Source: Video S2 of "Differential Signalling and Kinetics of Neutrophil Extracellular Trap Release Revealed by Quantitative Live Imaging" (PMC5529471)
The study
The authors film primary human blood neutrophils given various stimuli and use semi-automatic image analysis to quantify NETs, which are DNA fibres with granular proteins released outside the cell, and to separate them from other forms of cell death.

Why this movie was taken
To compare two treatments of healthy-donor neutrophils. Left panel (printed label "NET release"): viable opsonized S. aureus. Right panel (printed label "Toxin-induced cell death"): toxins from S. aureus culture. The labels are the authors' names for the panels. Magenta is Hoechst, which stains DNA and was loaded before filming; green is Sytox Green, a DNA dye that intact cell membranes keep out; grey is transmitted light. The bacteria carry no label named in the paper. Scale bars are 5 µm, but the panels differ in magnification. Stated duration is 4 h; the methods give 2 min between movie images, which does not exactly match the 133 frames. No clock is printed.

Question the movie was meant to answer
How do cell shape, and the location and staining of DNA, change over time under each treatment, and do the two treatments look different?

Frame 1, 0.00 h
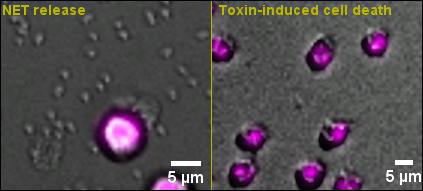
Neutrophils are short-lived blood phagocytes that carry a lobed nucleus of condensed chromatin and a cytoplasm packed with granules of proteases and antimicrobial proteins. They normally engulf opsonized bacteria through Fc and complement receptors and kill them inside phagosomes. They can also release decondensed chromatin coated with granule proteins as a NET. *S. aureus* toxins, by contrast, include pore-formers that can breach the plasma membrane directly. The experiment asks whether DNA leaves the cell differently in these two situations: Hoechst marks DNA from the start, whereas Sytox Green should report it only once the membrane fails or DNA is exposed outside.

At the start, the neutrophils in both panels appear intact, since their DNA carries Hoechst and shows no evident Sytox Green. Allowing for magnification, the cells are similar in size, roughly 8 µm across, and compact. In the toxin panel the nuclei are confined and uneven, consistent with lobes. On the bacterial side, the central neutrophil is round with a compact nucleus, and a thin, ruffled fringe on one side is probably a lamella or attached material. Around it lie scattered grains about 1 µm in size, as expected for *S. aureus*, mostly still free. A granular patch nearby could be clumped bacteria or cell remnants.

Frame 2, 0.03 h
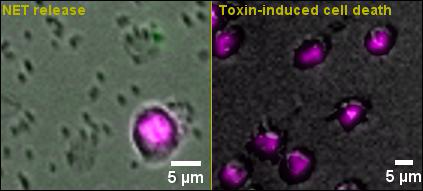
Both sets of neutrophils still exclude Sytox Green from their nuclei, so their membranes appear to be holding two minutes in. The toxin-exposed cells move a few micrometres in differing directions, and several become elongated or show ragged edges with short projections. This suggests that actin-driven spreading and crawling have begun, though loosely attached cells could also drift.

On the bacterial side, the neutrophil and surrounding bacteria shift together, so this is movement of the field rather than migration. The cell has become slightly less round, and its fringe now resolves into bacterium-sized grains around a thin margin. They are probably opsonized *S. aureus* held at a lamella by Fc or complement receptors, but engulfment is not shown. The altered nuclear pattern may reflect a focus change, so it is not evidence of chromatin decondensation.

A small Sytox-positive spot beside another granular cluster marks accessible DNA, perhaps from a dead bacterium or debris, separate from the intact neutrophil.

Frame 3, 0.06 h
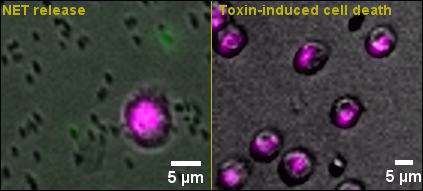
The bacteria-exposed neutrophil is now actively moving. Measured against the surrounding *S. aureus*, which shift together the other way, it travels about 4 µm in two minutes and leaves behind the grains that bordered its fringe. Those grains were therefore lying nearby rather than firmly held, so the earlier idea of receptor-bound bacteria is weakened. The cell now abuts a bacterium on its opposite side, and fine projections fringe its upper edge. Actin-driven crawling is the likely cause, perhaps toward bacterial or complement attractants, though drift of a loosely attached cell is possible. No uptake is visible.

The toxin-exposed neutrophils largely stay in place and become rounder, with their ragged projections mostly gone. Sublytic pores could be disturbing ion balance and the cortex, but ordinary retraction or a focus shift could look similar.

Neutrophil DNA in both panels stays confined and Sytox-negative, so there is no sign of membrane failure. A second faint Sytox spot lies by a bacterial cluster, away from the neutrophil.

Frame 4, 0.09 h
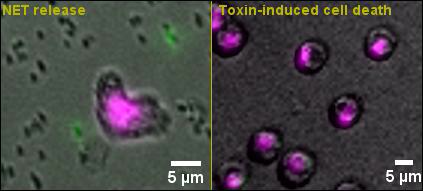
The bacteria-exposed neutrophil is now clearly crawling, and probably feeding. In two minutes it turns from a sphere into a bent, spread cell. One blunt pseudopod reaches over the site of a pair of *S. aureus*, while the main body advances roughly 4 µm over the neighbouring group and a granular lobe trails where the cell had been. Passive drift no longer explains this, because the cell extends itself while bacteria farther away shift only slightly. About half a dozen bacteria in its path are no longer visible as free grains, and its leading cytoplasm holds dark, bacterium-sized granules. Opsonin-receptor-driven engulfment is the likely reading, though bacteria lying under or over the cell would look similar. The nucleus moves and deforms with the body, and stays Sytox-negative, so this is locomotion rather than chromatin release.

The toxin-exposed neutrophils instead stay in place, smooth and rounded, with confined, off-centre nuclei. Continued rounding makes a focus effect less likely and fits a loss of polarity, but their membranes still exclude Sytox from the nuclei.

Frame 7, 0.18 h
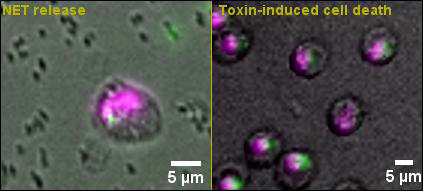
The toxin-exposed neutrophils are losing their membrane barrier. Sytox Green begins to enter at about 0.12 h and strengthens over the next four minutes in most cells, while one near the centre stays essentially negative. *S. aureus* pore-formers such as leukocidins are the probable cause, though pores are not shown. The DNA stays confined within rounded cell outlines, so the dye is coming in rather than chromatin coming out. Sytox sits on the same side of Hoechst in every cell, which suggests channel misalignment rather than displaced DNA.

The bacteria-exposed neutrophil instead appears to have engulfed a Sytox-positive particle. The nearby spot meets the cell's edge at 0.15 h, then lies within its outline beside the nucleus, with none left outside. This strengthens the phagocytosis reading, although a particle lying over or under the cell remains possible. The cell pulls in its pseudopod and spreads into a broad oval, with granular cytoplasm beside its nucleus. Because the nucleus itself remains Sytox-negative, this spot is probably ingested dead bacterium or debris, not early NET release.

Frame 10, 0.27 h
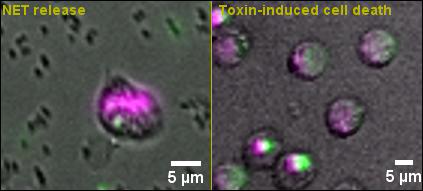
The toxin-exposed neutrophils go beyond leaking dye: their nuclei lose compactness one cell at a time. By 0.24 h two cells, and by 0.27 h a third, have gone from compact, off-centre DNA to a dim, mottled signal filling most of a rounded cell, and a fourth is partway. The central cell, already mottled, now takes up faint Sytox. Two neighbours keep compact nuclei that brighten with Sytox, so a focus change cannot easily explain the difference. Probably ions and water enter through toxin pores, swelling the nucleus and loosening or rupturing it, with chromatin diluted inside the cell. The cell outlines persist and no DNA extends beyond them, so spread chromatin here is not NET release.

The bacteria-exposed neutrophil remains alive and motile, reshaping its Sytox-negative nucleus into a band and raising a pointed protrusion. The Sytox-positive particle stays within the cell while shifting from the nuclear edge into the granular cytoplasm, which supports uptake into a phagosome.

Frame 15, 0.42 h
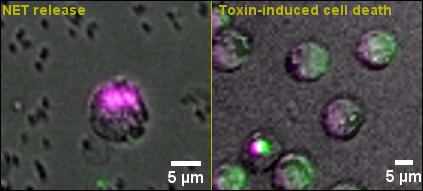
The toxin-damaged nuclei fail abruptly, long after the membranes do. One of the two remaining compact nuclei is intensely Sytox-positive at 0.30 h, yet by 0.33 h its DNA has become a dim signal filling the cell. A cell at the panel's edge probably follows by about 0.36 h. Such a fast switch, over ten minutes after dye entry, favours sudden nuclear swelling or rupture over gradual chromatin decondensation. Several mottled cells become more Sytox-dominated, perhaps as Sytox outcompetes or quenches Hoechst. One compact nucleus persists, and visible DNA stays within the cell outlines.

The bacteria-exposed neutrophil extends its point further at 0.30 h, then withdraws it and rounds up by 0.36 h, probably by cortical contraction. Its Sytox-negative nucleus gathers at one pole, opposite granular cytoplasm. The internal Sytox particle fades by 0.33 h, and a fainter spot then lies at the cytoplasmic margin; transport, digestion or focus could explain this. Rounding might precede NET release, but a pause in crawling looks the same.

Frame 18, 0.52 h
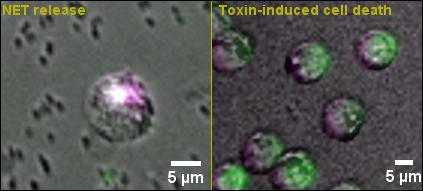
The bacteria-exposed neutrophil is probably losing its membrane barrier while its nucleus is still in place. Part of its DNA shifts from Hoechst alone at 0.42 h to strong overlap with Sytox by 0.48 to 0.52 h, although brighter transmitted light may add slightly. The cell widens from about 10 to 11 µm and stays round, so its earlier rounding now looks like the start of death rather than a pause in crawling. Its DNA remains at one pole with no fibres outside, so this is not yet a NET. Internal NET-forming processes or toxins secreted by the live *S. aureus* could cause the leak.

The last compact nucleus in the toxin panel fails between 0.45 and 0.48 h, leaving dim, mottled DNA throughout a cell that swells to match its neighbours. Simultaneous nuclear and cell expansion supports osmotic swelling, with the DNA still confined. Compact chromatin with Sytox therefore preceded collapse here, so dye entry alone cannot separate the treatments.

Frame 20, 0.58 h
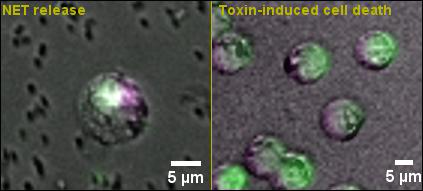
The bacteria-exposed neutrophil has now lost its membrane barrier, and its chromatin is probably starting to loosen. Sytox overlaps more of the DNA and reaches a diffuse zone beyond the brightest core, toward the cell centre, even though the transmitted light dims. That makes the earlier worry about added brightness unlikely. The cell also widens from about 11 to nearly 12 µm. Water entry and histone modification or protease digestion could each contribute, but none can be separated here. Hoechst still dominates one side of the nucleus, perhaps because a lobe is less accessible or the channels are offset. The cytoplasm stays granular, the faint Sytox spot persists at its margin, and no DNA crosses the cell outline, so there is still no NET.

The toxin-exposed cells hold their shape, as expected if osmotic swelling is largely finished, but their DNA keeps taking up dye: Sytox in several cells about doubles between 0.48 and 0.58 h. Their nuclear collapse was abrupt, whereas dye binding is slow, perhaps because more DNA sites open or pores keep admitting dye. Two neighbours now press together or overlap, with no sign that either releases DNA. The main contrast so far is pace: the bacteria-exposed nucleus softens gradually, whereas the toxin-damaged nuclei collapsed within about two minutes.

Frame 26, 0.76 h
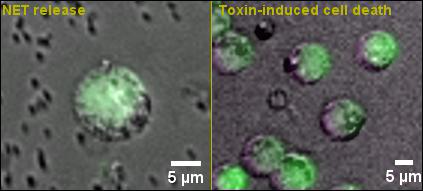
The bacteria-exposed neutrophil's chromatin is decondensing and swelling through the cell. Over about 10 minutes the Sytox-positive DNA grows steadily from a patch about 5 µm across at one pole to a mottled mass about 11 µm wide, pressing the granular cytoplasm into a crescent on the opposite side. The nuclear envelope has probably failed, letting chromatin mix with cytoplasm; in NETosis, elastase and histone citrullination are known to help loosen it, though neither is visible here. The cell widens only to about 13 µm, so swelling alone poorly explains the much larger DNA expansion. The Hoechst-dominated side becomes Sytox-positive by 0.70 h, which favours a late-accessible lobe over the channel offset suggested earlier. DNA still stops at the cell outline, so no NET has been released.

The toxin-exposed cells keep their outlines and confined DNA while their Sytox keeps climbing, by roughly half in several cells. Both treatments now give diffuse intracellular DNA that is gaining Sytox, so this state alone does not separate them; the slower, progressive expansion does so better.

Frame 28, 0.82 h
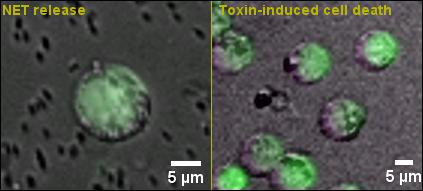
The bacteria-exposed neutrophil's chromatin is finishing its spread through the cell and becoming more uniform. At 0.76 h the Sytox-positive DNA was mottled with bright clumps; by 0.82 h it is smoother and reaches almost to the lower margin, where the granular crescent has thinned to a rim. Granules persist mainly along one side. The cell stays about 12 to 13 µm wide, so this is redistribution inside a fixed outline rather than further swelling. Chromatin is probably still loosening and mixing with cytoplasm and granule contents, although dimmer transmitted light and a small focus change could also soften the texture. The outline remains smooth and closed, and the small projection at its upper edge carries no Sytox, so no NET has been released.

The toxin-exposed neutrophils stay in place with their DNA confined. Their shapes have settled, yet most still gain a little Sytox, so dye binding to the dispersed chromatin is not yet complete.

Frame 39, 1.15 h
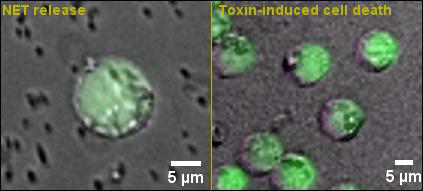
The bacteria-exposed neutrophil has entered a holding phase: its chromatin is loosened and spread through the cell but still held in. Over about 20 minutes its outline widens only slightly, from about 12.5 to 13 µm, and the Sytox-positive DNA stays almost uniform, so most of the expansion was over by 0.82 h. The plasma membrane already leaks dye, yet leakage alone does not let chromatin out. The remaining membrane is probably still a barrier to such large polymers; in PMA-stimulated neutrophils too, the membrane briefly blocks the expanding chromatin before it bursts (PMC6138659).

A few dark, Sytox-excluding inclusions, roughly the size of the free *S. aureus*, now stand out clearly inside the DNA and keep their positions. They could be phagosomes holding bacteria, which would support earlier uptake, or vacuoles. Bright specks along the lower rim are probably displaced granules. The upper projection still lacks Sytox, so there is no NET.

The toxin-killed neutrophils keep their outlines but not a constant signal: Sytox rises by about a third to nearly twofold in most of them, while the two brightest level off. Dye is therefore still reaching or binding their confined DNA long after the membranes failed. They stay in place while unstained bodies drift past, so they are probably still attached to the substrate.

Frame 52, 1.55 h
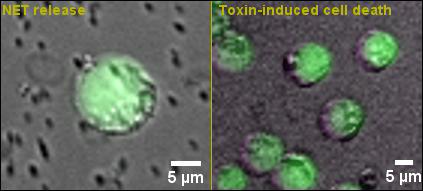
The bacteria-exposed neutrophil remains in its holding phase, but its chromatin is taking up more dye. Sytox rises gradually from about 1.4 h and most clearly by 1.55 h, when the cell's core is over half again as bright in Sytox as at 1.15 h. The early part coincides with brighter transmitted light, but the last rise is stronger in Sytox than in the surroundings, so it is probably real. Either the membrane leaks more, or histone loss or cleavage is opening further binding sites on the DNA. The cell stays about 13 µm wide, so added swelling is not the cause.

The Sytox-excluding inclusions and peripheral granules largely keep their places, suggesting that the interior is not mixing freely and some cytoskeleton or gelled chromatin still holds it. No DNA crosses the outline, so more than 40 minutes after the chromatin spread, there is still no NET.

The toxin-killed neutrophils now diverge. Most hold a steady Sytox signal, but one at the edge of the field, among the first to leak and earlier the brightest, loses about 40% of its Sytox while its outline stays in place. No halo appears around it, so its DNA is fading without a NET-like release. Digestion, perhaps by nuclease in the bacterial culture fluid, or slow loss of small DNA fragments could explain this.

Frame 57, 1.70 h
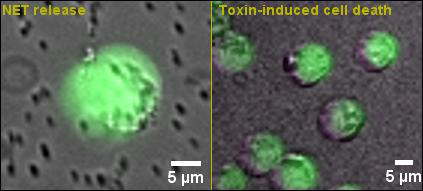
The bacteria-exposed neutrophil has ruptured, and its chromatin is spilling out: this is the start of NET release. The outline is still closed at 1.61 h, but two minutes later its edge is lost on the side away from the granules, and Sytox-positive DNA spreads past it. The DNA grows from about 13 to 17 µm across by 1.70 h, as a soft-edged cloud rather than distinct fibres. Probably the swollen chromatin pushed through a weakened membrane; in PMA-stimulated neutrophils, chromatin swelling pressure and a dismantled actin cortex are enough to break it (PMC6138659). The remaining granules and inclusions stay near their places, so the whole cell is not simply inflating. The total Sytox signal also rises about threefold within these five minutes, suggesting that dye access was limiting until now; glow could widen the halo but not erase the outline.

A bacterium that abutted the cell now lies within the cloud, though trapping or killing is not shown. Just before rupture, at 1.61 h, part of the extra Sytox seen at 1.55 h had fallen back, but the core was still brighter than at 1.15 h, so a slow rise probably preceded the break.

Most toxin-killed neutrophils still retain their DNA, while the one at the edge of the field continues to fade.

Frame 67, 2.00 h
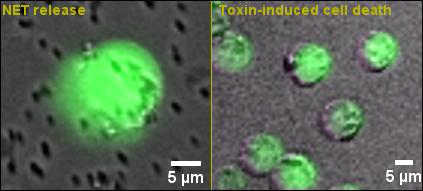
The ruptured neutrophil keeps releasing chromatin, but much more slowly. Its Sytox-positive cloud took about five minutes to grow from 13 to 17 µm, then needs about 18 minutes to reach roughly 19 µm. Most of the new spread is on the side away from the granules. A fast first burst followed by creeping expansion suggests that stored swelling pressure is spent first, after which the chromatin loosens like a hydrating gel. The total Sytox signal keeps climbing, to about five times its value just before rupture. The cell cannot have gained that much DNA, so more binding sites are probably opening as proteins leave it and dye reaches it freely. This brightening may exaggerate the faint margin.

The peripheral granules and Sytox-excluding inclusions barely move, so part of the cell remnant probably still anchors the DNA. No distinct fibres are resolved.

The bacterium within the cloud stays in place, but this is no evidence of trapping: it already sat still there, beside a faint granular patch, long before the DNA reached it, and bacteria outside are equally still. Bacteria that appear at the cloud's upper edge at 1.85 and 1.94 h are gone from there in the next view, so contact there does not guarantee capture.

Most toxin-killed neutrophils hold their DNA and even brighten, but the one at the edge of the field has lost over two thirds of its peak Sytox, still without a halo.

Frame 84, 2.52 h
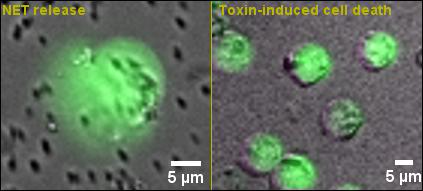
The released chromatin has nearly stopped spreading and is now losing signal. In about half an hour the cloud widens only from about 19 to 20 µm, reaching around the projection on the cell's upper edge, and most of that comes before 2.3 h. From about 2.1 h its Sytox core dims and loses its even glare, and the summed Sytox over the whole cloud falls by about a fifth. Simple spreading would dim the core but keep the sum, so DNA or dye is probably being lost. *S. aureus* nuclease, known to degrade NETs (PMC6849659), DNA leaving the focal plane or bleaching could each contribute. The dimming persists when the transmitted light darkens again by 2.52 h, so background brightness does not explain it. Because the margin still spreads as the signal falls, rising brightness is not driving this expansion.

The granules and Sytox-excluding inclusions hold their places, so the remnant still anchors the DNA, and the bacterium inside the cloud stays put. No separate fibres are resolved.

In the toxin panel, the cell at the edge of the field has lost nearly all its Sytox and its outline is now only a ghost, and the central cell loses about a third of its own. Neighbours stay bright or brighten, so uniform bleaching is unlikely. No halo surrounds the fading cells, so their DNA is probably being degraded or seeping out in amounts too dilute to see.

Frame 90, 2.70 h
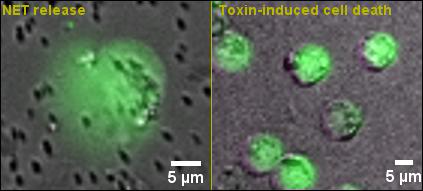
The NET is losing Sytox signal without spreading measurably further. The cloud stays about 20 µm wide, yet its bright core fades progressively, mostly after 2.58 h, by about a fifth on both the open and the granule side. Dimmer transmitted light adds to the final drop but not to its earlier part. DNA may be thinning out of the focal plane, being cut by *S. aureus* nuclease or losing dye to bleaching. In another recording of this study, a NET dimmed while a Sytox-positive neutrophil beside it kept brightening, so bleaching alone is a weak explanation.

The granules, inclusions and enclosed bacterium hold their places, so the remnant and gel-like DNA are probably still anchored. A small Sytox spot appears just beyond the cloud at 2.70 h. It could be a dead bacterium or DNA fragment, but its origin is not shown.

Among the toxin-killed neutrophils, the central cell dims by about another fifth and the one at the edge of the field remains an empty ghost, while the others keep their DNA inside unchanged outlines and stay bright.

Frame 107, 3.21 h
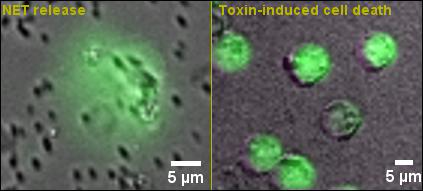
The last intact edge of the NET-releasing neutrophil is probably giving way, and DNA is starting to seep past it. Its granule-side margin still forms a smooth arc at 2.79 h, but softens by 3.03 h and can hardly be followed by 3.12 to 3.21 h. Over the same period Sytox appears a few micrometres outside that margin, where there was almost none at 2.85 h. The bright upper projection breaks up into a grainy ring, and the lower granules shift by about 1 µm. Slow proteolysis of the residual membrane and cortex could explain this, though a focus change may contribute. The Sytox-excluding inclusions and enclosed bacterium stay put, so a DNA scaffold probably still holds the inclusions.

The cloud remains about 20 µm wide without resolved fibres, but its DNA signal is shifting. The open side loses about 30% of its Sytox by 3.03 h and does not recover, whereas the granule side regains signal as the transmitted light brightens. The total stays roughly 40% below its peak near 2.1 h, so the loss is lasting. The Sytox spot outside the cloud is gone by 2.79 h and was probably drifting.

Most toxin-killed neutrophils retain closed outlines and confined DNA. The central cell may be fading slightly further, while one of its neighbours still gains Sytox.

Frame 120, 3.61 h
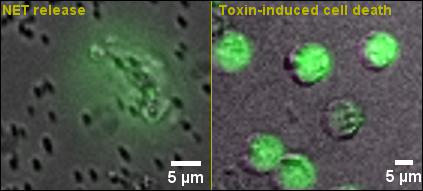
The NET is shifting sides as it fades: chromatin seeps out past the granule-side margin while the open side empties. Beyond the granule side Sytox more than doubles between 3.21 and 3.58 h and reaches 13 to 15 µm from the cell centre, whereas the open side's core loses over 40% and its outer fringe nearly vanishes. The open side pales through 3.48 and 3.55 h even though transmitted light is then as bright as or brighter than at 3.21 h, so background cannot explain it; the darker light at 3.61 h only exaggerates it. Some DNA may be relocating, but the total also falls by about a fifth, so DNA cutting by *S. aureus* nuclease, escape from the focal plane or bleaching remain candidates.

Within the old outline, Sytox is best retained along the granular remnant, including one compact spot, perhaps denser DNA or a dead bacterium. Pale material reaches another 1 to 2 µm beyond the old granule-side edge, supporting breakdown of that margin, while the Sytox-excluding inclusions mostly keep their arrangement. The enclosed bacterium stays put as the DNA signal around it wanes, so its stillness does not depend on dense DNA.

Most toxin-killed neutrophils stay rounded with confined DNA. The central cell keeps only patchy Sytox while most of its neighbours are still brightening.

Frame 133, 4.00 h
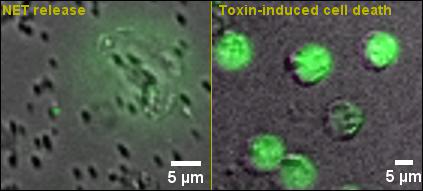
The NET's granule side, already seeping DNA, gives way in an abrupt second release. Between 3.67 and 3.73 h the band of granules loosens, a pale fragment moves a few micrometres outward, and the haze of Sytox-positive DNA 13 to 15 µm from the cell centre nearly doubles within four minutes, at least 4 µm beyond the old margin, then stops growing. Two bacteria that were outside now lie well within the haze without having moved, so the NET has come to them; killing is not shown. The spread persists when transmitted light darkens at 3.82 h, so brightness does not explain it. Proteolysis probably weakened the last membrane and cortex until residual gel pressure opened it. The Sytox-excluding inclusions keep their arrangement and match free *S. aureus* in size and shape, favouring ingested bacteria over vacuoles. At 4.00 h a bacterium-sized Sytox spot appears beyond the cloud, on the opposite side; it could be a dead bacterium or a drifting fragment.

Most toxin-killed neutrophils still hold their DNA in rounded outlines, several brighter than ever, but the central cell has lost about half its peak Sytox and the one at the edge of the field all of it, neither with a visible cloud. Both treatments breached membranes and dispersed chromatin inside the cell, but only the bacteria-exposed neutrophil released a chromatin cloud, more than an hour after dye entry.

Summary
Neutrophils kill opsonized bacteria inside phagosomes and can also release chromatin as NETs; *S. aureus* toxins can instead breach their membranes. The bacteria-exposed neutrophil crawled over *S. aureus* from 0.06 h and probably ingested some, then rounded by 0.36 h. Sytox began to reach its DNA at about 0.45 h, while the nucleus still lay at one pole. Chromatin then spread through the cell by 0.82 h and stayed held in for about 45 minutes. The cell ruptured just after 1.61 h; its DNA cloud grew from 13 to about 19 µm by 2.00 h as total Sytox rose about fivefold. From about 2.1 h the cloud faded. DNA seeped past the granule side from about 3.1 h, and that side opened abruptly at about 3.7 h.

The toxin-exposed neutrophils rounded within minutes and admitted Sytox from about 0.12 h. Their nuclei collapsed one by one, the last by 0.48 h, as the cells swelled. Toxin pores and osmotic swelling are the probable cause. Afterwards their shapes hardly changed, but their DNA staining did. Most kept gaining Sytox, several until 4.00 h, whereas one cell at the edge of the field lost all of it between about 1.2 and 2.5 h and the central cell lost about half of its peak. None formed a cloud.

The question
The treatments look different, but the movie answers only partly. Toxin-exposed cells round, swell and mostly keep closed outlines; their DNA disperses abruptly inside the cell, changes from Hoechst- to Sytox-dominated, and then either stays or fades in place (0.27, 0.82, 2.00 and 4.00 h). The bacteria-exposed cell crawls, rounds, loosens its chromatin gradually with a similar change from Hoechst to Sytox (0.42 to 0.70 h), then loses its outline as Sytox-positive DNA spreads outside (2.00 and 4.00 h). At 0.82 h both show diffuse intracellular Sytox, so staining alone cannot separate them; release and pace do. Only one bacteria-exposed cell was followed throughout, live bacteria may also secrete toxins, no fibres were resolved, and the times are approximate. In the study's wider view of live *S. aureus*, most Sytox-positive neutrophils stayed round and only a few became NETs, so this cell's route is not the only one.

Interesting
1. Toxin-damaged nuclei differ in order of failure. Some stayed compact for over ten minutes after Sytox entry, while the central cell was mottled before clear uptake. Small pores may pass ions before dye. The sequence is fairly certain, the cause is not. Test with ion indicators, differently sized dyes, a nuclear-envelope marker and osmotic protectants.

2. The bacteria-exposed cell leaked dye over an hour before release, then opened first away from its granules; its granule side only seeped DNA from about 3.1 h and burst at about 3.7 h. The residual cortex and membrane may set when and where chromatin escapes; in PMA-stimulated neutrophils, swelling chromatin breaks the membrane about half an hour after filling the cell (PMC6138659). The timing is clear in this cell, the mechanism is a guess. Test with membrane and actin markers, actin or protease inhibitors, and many cells.

3. DNA signal was lost in both panels, from the NET after 2.1 h and from some toxin-killed cells, while other toxin-killed cells brightened. Secreted nuclease could act on both, since *S. aureus* nuclease degrades NETs (PMC6849659). In another recording, a NET faded beside a brightening Sytox-positive cell, which argues against bleaching alone. The loss is clear, the cause is a guess. Test with nuclease-deficient *S. aureus*, nuclease inhibitors and measurement of DNA in the medium.

4. Bacterium-sized, Sytox-excluding inclusions kept their arrangement through rupture, and bacteria outside were overtaken by the DNA haze. One NET might hold both ingested and extracellular bacteria. Confidence is moderate for ingestion. It is very low for trapping, since the enclosed bacterium was already still before release. Test with pre-labelled bacteria, viability reporters and gentle flow.

